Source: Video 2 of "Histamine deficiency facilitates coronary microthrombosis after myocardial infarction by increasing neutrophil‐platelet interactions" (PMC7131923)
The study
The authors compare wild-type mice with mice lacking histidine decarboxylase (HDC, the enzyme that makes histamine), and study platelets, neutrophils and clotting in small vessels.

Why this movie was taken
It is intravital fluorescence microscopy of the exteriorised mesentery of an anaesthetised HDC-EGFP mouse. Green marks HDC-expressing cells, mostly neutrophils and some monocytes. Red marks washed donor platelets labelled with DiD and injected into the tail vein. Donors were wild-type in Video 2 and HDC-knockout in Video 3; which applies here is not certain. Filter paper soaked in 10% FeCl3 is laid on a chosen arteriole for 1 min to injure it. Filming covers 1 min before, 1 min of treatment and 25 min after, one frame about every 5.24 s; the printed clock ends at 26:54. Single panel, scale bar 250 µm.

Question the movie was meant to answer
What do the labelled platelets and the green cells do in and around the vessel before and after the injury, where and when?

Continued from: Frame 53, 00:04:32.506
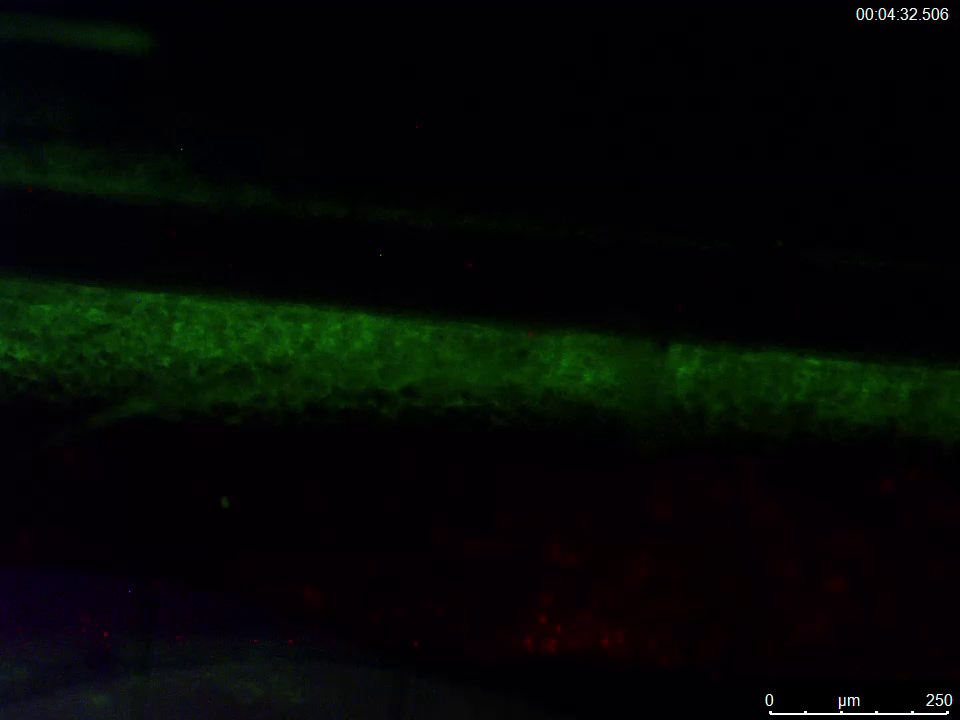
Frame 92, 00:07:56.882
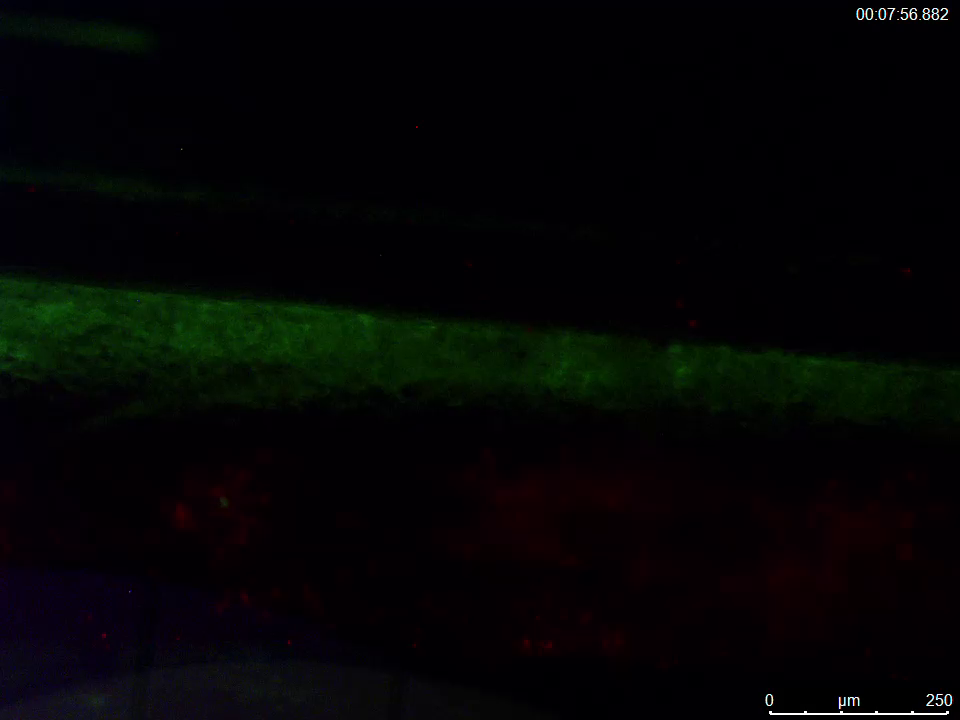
Platelet deposition in the venule now spreads quickly, and the clearest new aggregate forms around a probable HDC-EGFP leukocyte that was already there. That small body holds the spot where a fixed cell sat before injury. A little DiD signal appears beside it by 7:20, grows by 7:41, and by 7:56 platelets surround it in a patch roughly 140 µm across. So here platelets gathered at the cell, rather than the cell being recruited to platelets. P-selectin binding PSGL-1 could link them, but both may simply favour the same injured wall, or overlap at different depths.

Over the same half minute, a blurred DiD haze brightens farther along the venule, beyond a darker gap, and total platelet signal more than doubles on that side. The older cluster at the outer margin persists but dims. Growth at several sites therefore fits better than one cluster shifting, and the haze is probably out-of-focus or slow-moving platelets.

In the arteriole, a few DiD spots hold near the venule-side wall, probably small adherent deposits, without occlusion in view. Tissue EGFP-channel signal declines slowly, consistent with bleaching or defocus, and no influx of HDC-EGFP cells is visible.

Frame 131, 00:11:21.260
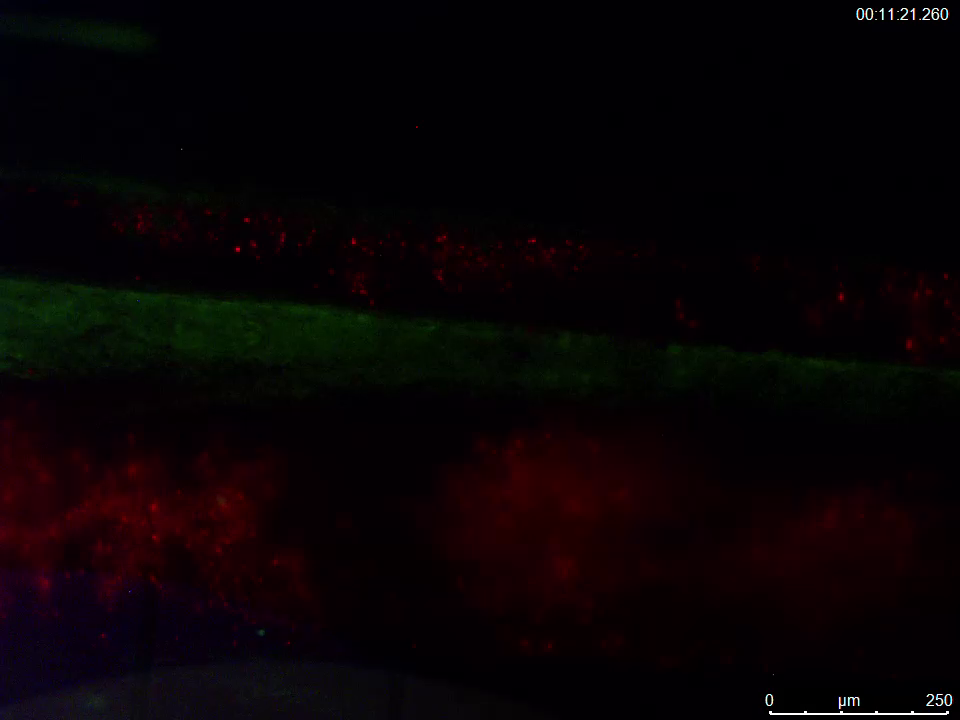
Platelet deposition now accelerates in both vessels, and the arteriole joins in about eight minutes after FeCl3 exposure. Only isolated DiD spots hold there until about 9:36. Clusters appear by about 10:08, then merge into a speckled band roughly 680 µm long beside the wall away from the venule, with more at the far end. Several spots keep their places, so these platelets are adherent. High-shear capture by von Willebrand factor, then ADP and thrombin activation, probably drives this; slowing flow could help. Occlusion is not established, and unlabelled platelets may occupy dark areas.

In the venule, the patch around the fixed HDC-EGFP body persists and spreads to about 400 µm. The second, blurred aggregate also builds beyond a darker gap, and its near edge begins to move toward the first.

The fixed body stays put but fades. Two other small HDC-EGFP bodies enter near the venule's outer margin at about 10:07. One holds its place for nearly a minute and is gone by 11:00. The other jumps about 20 µm, then glides on at about 0.5 µm/s, covering some 55 µm by 11:21. A slowly rolling or crawling leukocyte, or one carried by creeping blood, would do this; no broad influx accompanies the platelet surge.

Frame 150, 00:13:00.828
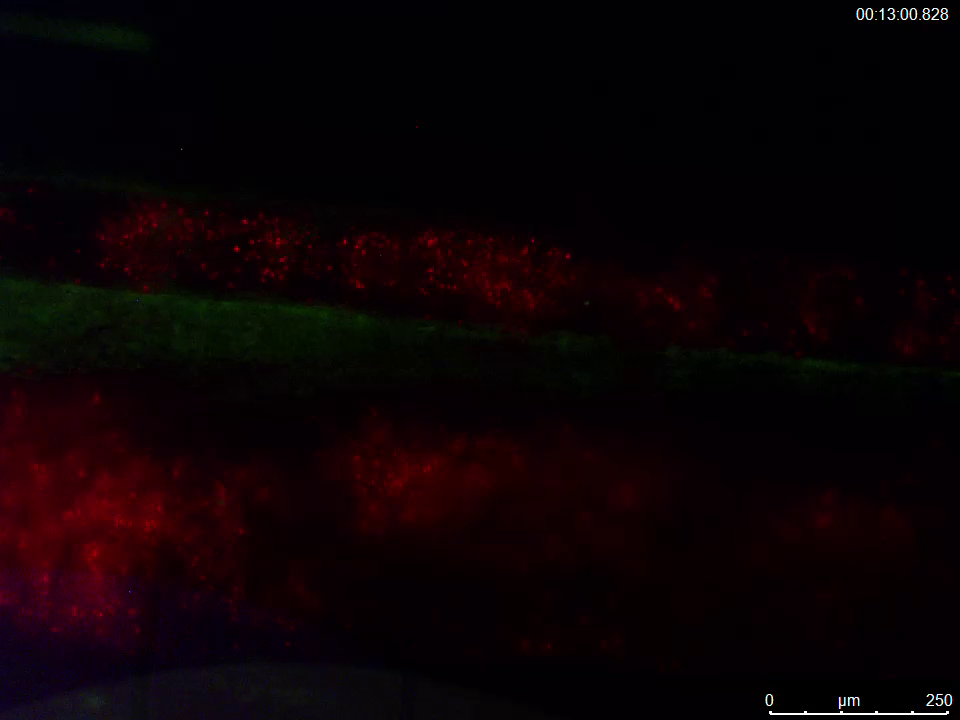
The arteriolar thrombus thickens across the lumen and fills in along the vessel. DiD platelets build within the main band until, at its densest, they span three quarters or more of the lumen, and new clusters begin to bridge the sparse stretch toward the far end. The band also creeps about 10 µm along the vessel. Platelets recruiting platelets through ADP, thromboxane and thrombin fits the growth, and blood pushing on a soft plug could explain the creep. Deposits at different depths overlap in this view, so occlusion remains unproven.

In the venule, the second aggregate drifts toward the first, its near edge advancing more than 150 µm by about 12:29. Its loose tip then runs ahead at 2 to 4 µm/s and thins out, which leaves the visible edge farther back, but the platelets behind it keep moving toward the first aggregate at about 1 µm/s. This one-way drift suggests a loose mass carried by sluggish blood, shedding fragments toward the first.

The fixed HDC-EGFP body is barely detectable, and the brightest platelets now lie well over 100 µm away, which weakens my idea that it organises the aggregate. The gliding body near the outer margin is gone by 11:36. One tiny green point appears in the arteriole, too brief to call recruitment.

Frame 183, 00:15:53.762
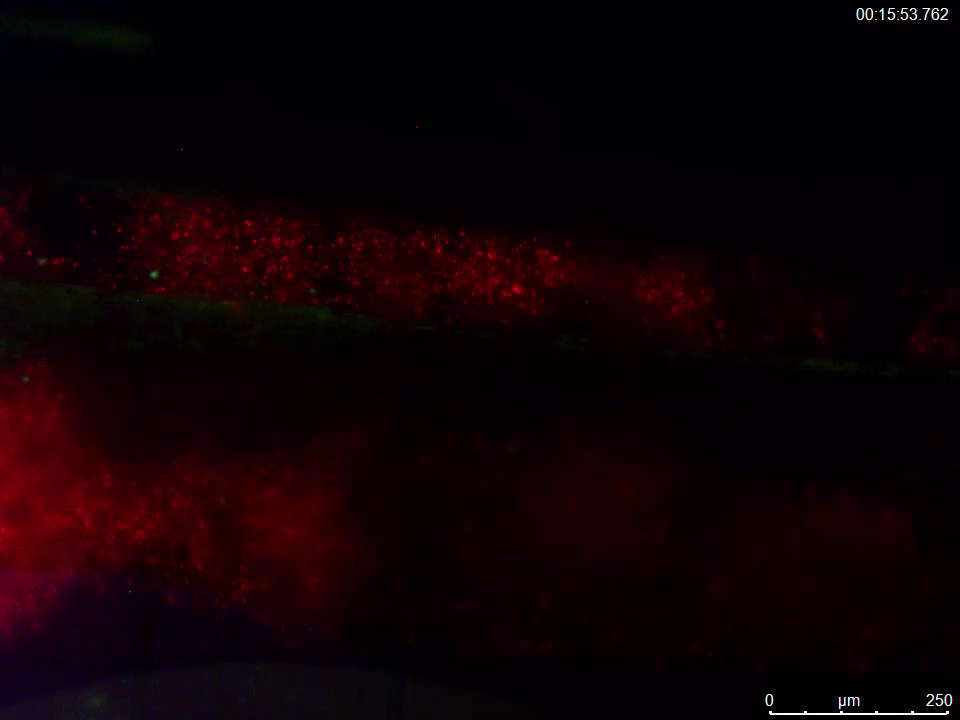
The arteriolar plug lurches and then locks in place. Until 14:51 it creeps along the vessel at about 0.2 µm/s. By 14:56 it springs back the other way, about 7 µm in its middle and 17 µm toward its far end, while a fixed cell over the venule does not move. Platelets then spread across remaining gaps until they span nearly the full lumen, and the main band stops creeping. Recoil when flow stops pushing, as in occlusion, would fit, but clot contraction could too. A dark pocket persists beside it, so occlusion remains unproven.

HDC-EGFP leukocytes appear just inside the venule-side wall from 14:04 to 14:14, minutes after the platelets. Three are seen; platelet sharpness is unchanged, so arrival fits better than refocusing. One holds its place through 15:53. Another brightens abruptly at 14:51, steps about 14 µm inward as the plug lurches, then drifts about 20 µm along it, so it is probably lodged in the plug's edge. Platelet P-selectin binding PSGL-1 could hold them; histamine release cannot be seen.

In the venule, the second aggregate moves about 60 µm in 26 seconds, then slows and merges with the first. The fixed HDC-EGFP cell stays put as platelets move past it.

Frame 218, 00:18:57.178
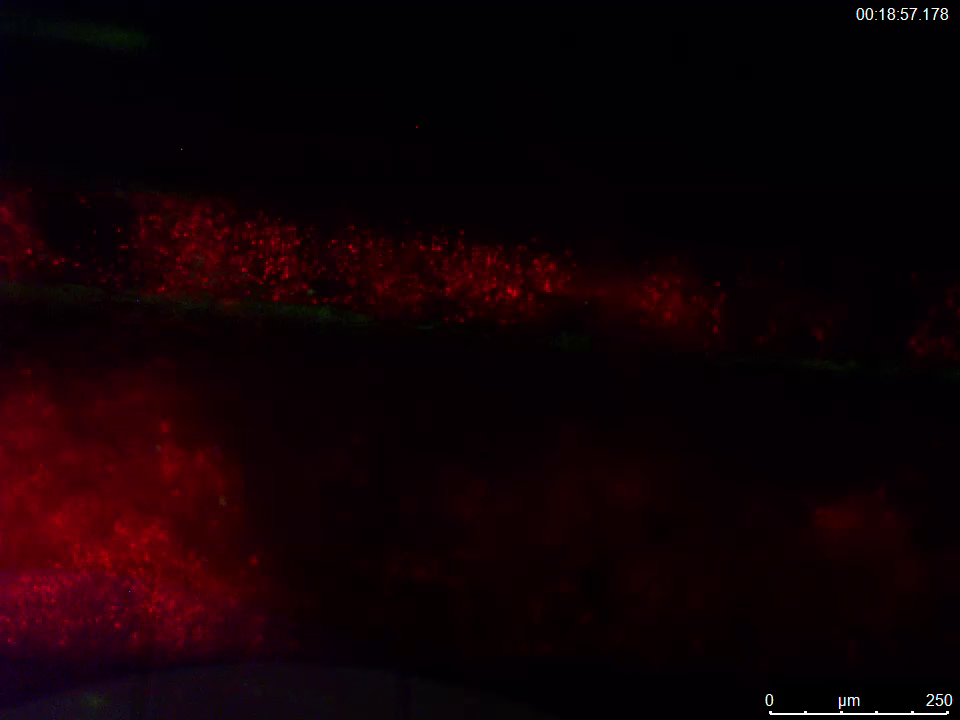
The arteriolar thrombus has matured into a stable plug, while the venular mass is still fed and reshaped by moving blood. In the arteriole, most DiD spots hold their places and platelet recruitment has largely plateaued, apart from filling at one end. Fibrin probably helps, but it is unlabelled. One HDC-EGFP cell stays at the plug's venule-side edge throughout. The brightest drifts about 10 µm more, then vanishes within five seconds near 16:25 at full brightness, so it was probably released or moved out of the plane rather than bleached. The third fades by about 17:12. Occlusion remains unproven.

In the venule, platelets clear from mid-lumen by 17:28, the edge withdrawing about 200 to 300 µm, as others fill the outer margin. A fainter mass then crosses from farther along the vessel on the arteriole-facing side, joins by 18:25 and brightens into one blunt front.

An HDC-EGFP cell travels in with it. It covers about 190 µm between 18:10 and 18:25, at 10 to 14 µm/s, then slows abruptly among the platelets and drifts only about 17 µm by 18:57. This is leukocyte delivery by slow blood followed by trapping or adhesion. The other, fixed cell stays put as platelets leave and return around it.

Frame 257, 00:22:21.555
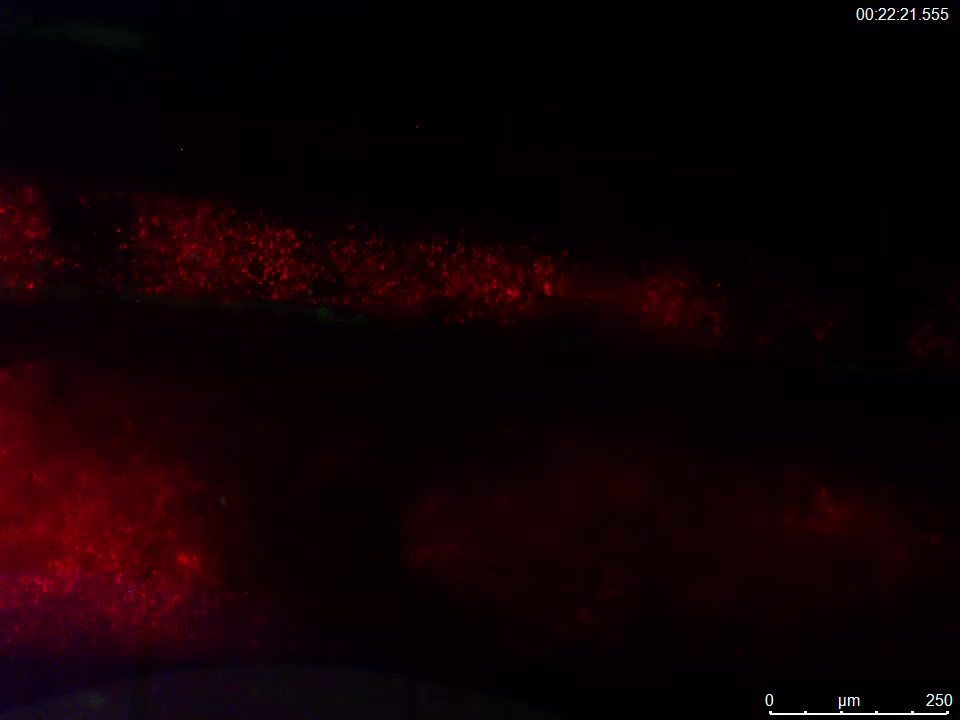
The arteriolar thrombus holds firm while the venular mass slowly recedes. Most arteriolar DiD spots stay in place, and the only clear addition is at one end, where platelets fill in to a straighter edge across the lumen beside the dark pocket. That pocket could hold trapped red cells or unlabelled platelets, so occlusion remains unproven. One HDC-EGFP cell stays fixed just inside the venule-side edge of the plug, fading but not moving, which suggests firm adhesion or trapping. A separate rounded body stands out in the wall nearby, but refocusing could reveal it.

In the venule, the cell that travelled in fades among the platelets by about 19:34, through burial or bleaching. The front retreats roughly 40 µm, mainly after about 20:36, and its arteriole-facing shoulder thins most by 22:21. Platelets inside the mass also shift the same way by a few micrometres every 15 seconds, while a bright clump near the front barely moves. Uneven compaction or slow drift fits, with some detachment possible. Farther along, diffuse haze becomes a faint blunt-edged mass by 22:21, facing the first across roughly 250 µm, probably through shifting sluggish blood.

The other HDC-EGFP cell stays fixed as platelets withdraw to its edge, reinforcing anchorage.

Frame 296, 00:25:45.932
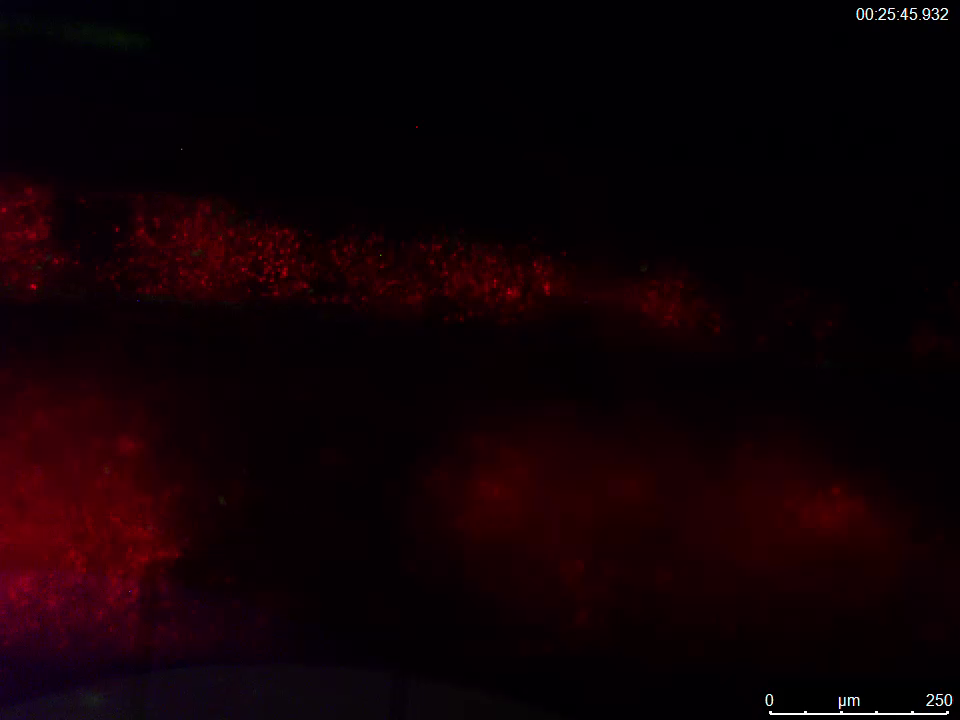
The arteriolar thrombus stays in place while HDC-EGFP cells now reach the venular mass one at a time. In the arteriole, the main DiD spots and the borders of the dark pocket persist, so the plug is neither clearly growing nor breaking up. Slight dimming is more likely bleaching or defocus than platelet loss. The HDC-EGFP cell at the plug's venule-side edge remains, very dim, with other faint specks among the platelets; the separate wall body disappears after 24:06.

In the venule, the first mass's arteriole-facing shoulder thins through 25:09, then fills again by 25:45 as its front ends 30 to 50 µm farther back. Between 24:22 and 25:04, HDC-EGFP cells appear in the gap and shift toward this mass, unevenly; one dim cell lies inside it from 25:25, possibly one of these. Another is in the gap at 25:41. Some blood therefore still moves here, carrying leukocytes to the platelets, although this frame rate cannot always link one position to the next.

The opposing mass loses its blunt edge by 22:52, surges toward the first at about 25:09, then brightens diffusely while one far clump holds position. The anchored HDC-EGFP cell now lies outside the platelet front, supporting anchorage rather than platelet binding.

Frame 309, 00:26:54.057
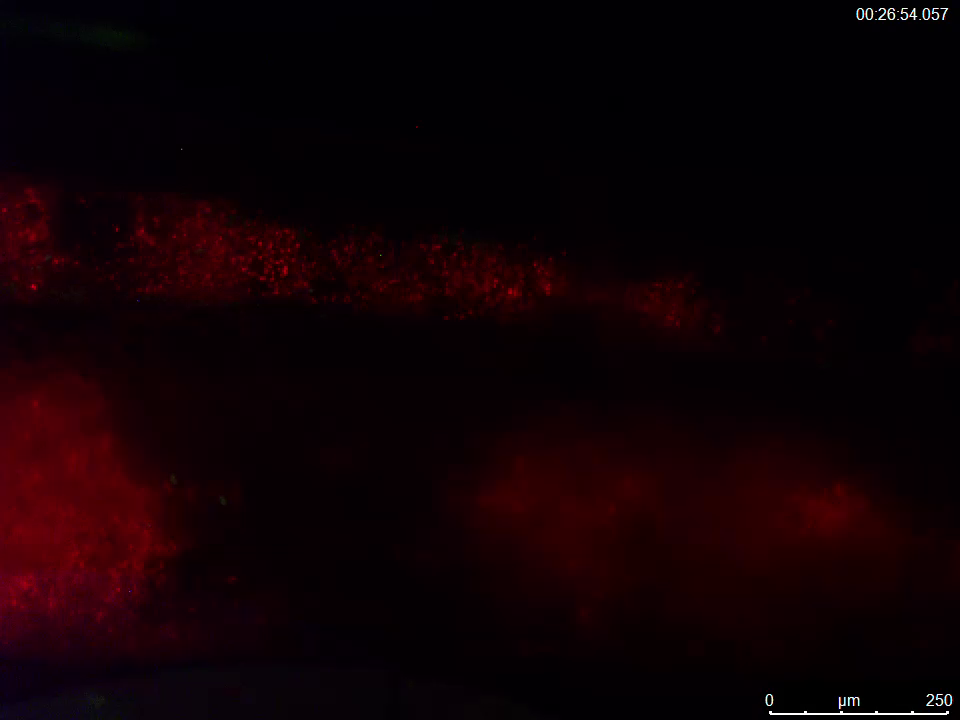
The arteriolar plug holds to the end of filming: its main DiD spots and the dark pocket keep their places, so platelet recruitment and loss are both small, although flow and full occlusion remain unresolved. The very dim HDC-EGFP cell at its venule-side edge is still there more than twelve minutes after it appeared, and faint specks persist among the platelets. This is lasting retention of one cell, without a broader influx.

The venular masses are still rearranging. The first brightens and its arteriole-facing shoulder firms into a sharper, sloping edge, mostly within ten seconds, then changes little. The opposing mass draws its near edge back by roughly 50 µm while its far clump stays put. Loosely packed platelets shifting in sluggish blood around firmer attachments probably explain both, with some contraction or refocusing possible.

Another HDC-EGFP cell arrives at the first front by 25:51, about 75 µm from the anchored cell, and stays fixed to the end. It is not the dim cell inside the mass, because both are visible together at 25:51. It is probably the one seen in the gap ten seconds earlier, which would mean it was carried about 170 µm and then arrested, though an unseen cell could also have been uncovered.

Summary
Quiet endothelium normally keeps platelets from sticking; FeCl3 makes the wall adhesive, and activated platelets then recruit more. Before injury (00:00–00:57), the probable arteriole and companion venule showed no DiD-platelet aggregate, while HDC-EGFP cells lay around and over both. During treatment (about 01:03–02:00) the view was progressively hidden. When it returned, the arteriole was open in outline and most HDC-EGFP signal was lost. Fixed platelet patches showed in the venule by 02:05, but clusters formed in the arteriole only by 10:08. There they built a band about 680 µm long that crept along the vessel, sprang back at 14:56, spread across nearly the whole lumen and then held its place to 26:54. Adhesion followed by ADP-, thromboxane- and thrombin-driven growth probably explains this, with fibrin likely stabilising it. In the venule, loose platelets drifted in waves toward one mass, which kept reshaping. Complete arteriolar occlusion could not be established.

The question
The movie answers largely for platelets: absent as aggregates before injury, in the venule by 02:05 and the arteriole by 10:08, as the 00:00, 02:00, 15:53 and 26:54 frames bracket. For HDC-EGFP cells it answers partly. Many surround the vessels beforehand, but most disappear from view during treatment. One fixed cell over the venule persists throughout, and platelets gather at it at 07:20–07:56. A few cells join late: three at the arteriolar plug's edge from 14:04–14:14, of which one stays, dimming, to the end, and single cells carried to the venular mass at 18:10–18:25 and near the end. There is no mass recruitment, and fading signal could hide dim cells. Histamine's role and donor genotype cannot be judged from this movie.

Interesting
First, the venule collects platelets about eight minutes before the arteriole, an order also seen in another of the paper's movies. Its thinner wall and lower shear may favour deposition, or FeCl3 may have reached it more strongly. The order is fairly certain, the cause is not. Separate, equal treatment of each vessel with flow and iron measurements would test this.

Second, the arteriolar plug's recoil at 14:56 may mark the moment flow stopped pushing it; in other FeCl3 studies, occlusion takes 5 to 30 minutes [PMC4116643]. Contraction could also do it. The movement is clear, the cause a guess. Flow tracers, fibrin labelling and fast volume imaging would discriminate.

Third, large, bright perivascular HDC-EGFP cells could be mast cells, another histamine source; in another HDC reporter line most peritoneal mast cells are labelled [PMC6821885]. Their signal is lost across treatment, through acid quenching, cell damage, residual iron or defocus. Avidin or c-Kit labelling would identify them; an acid-only control, pH restoration and a viability dye would help explain the loss.

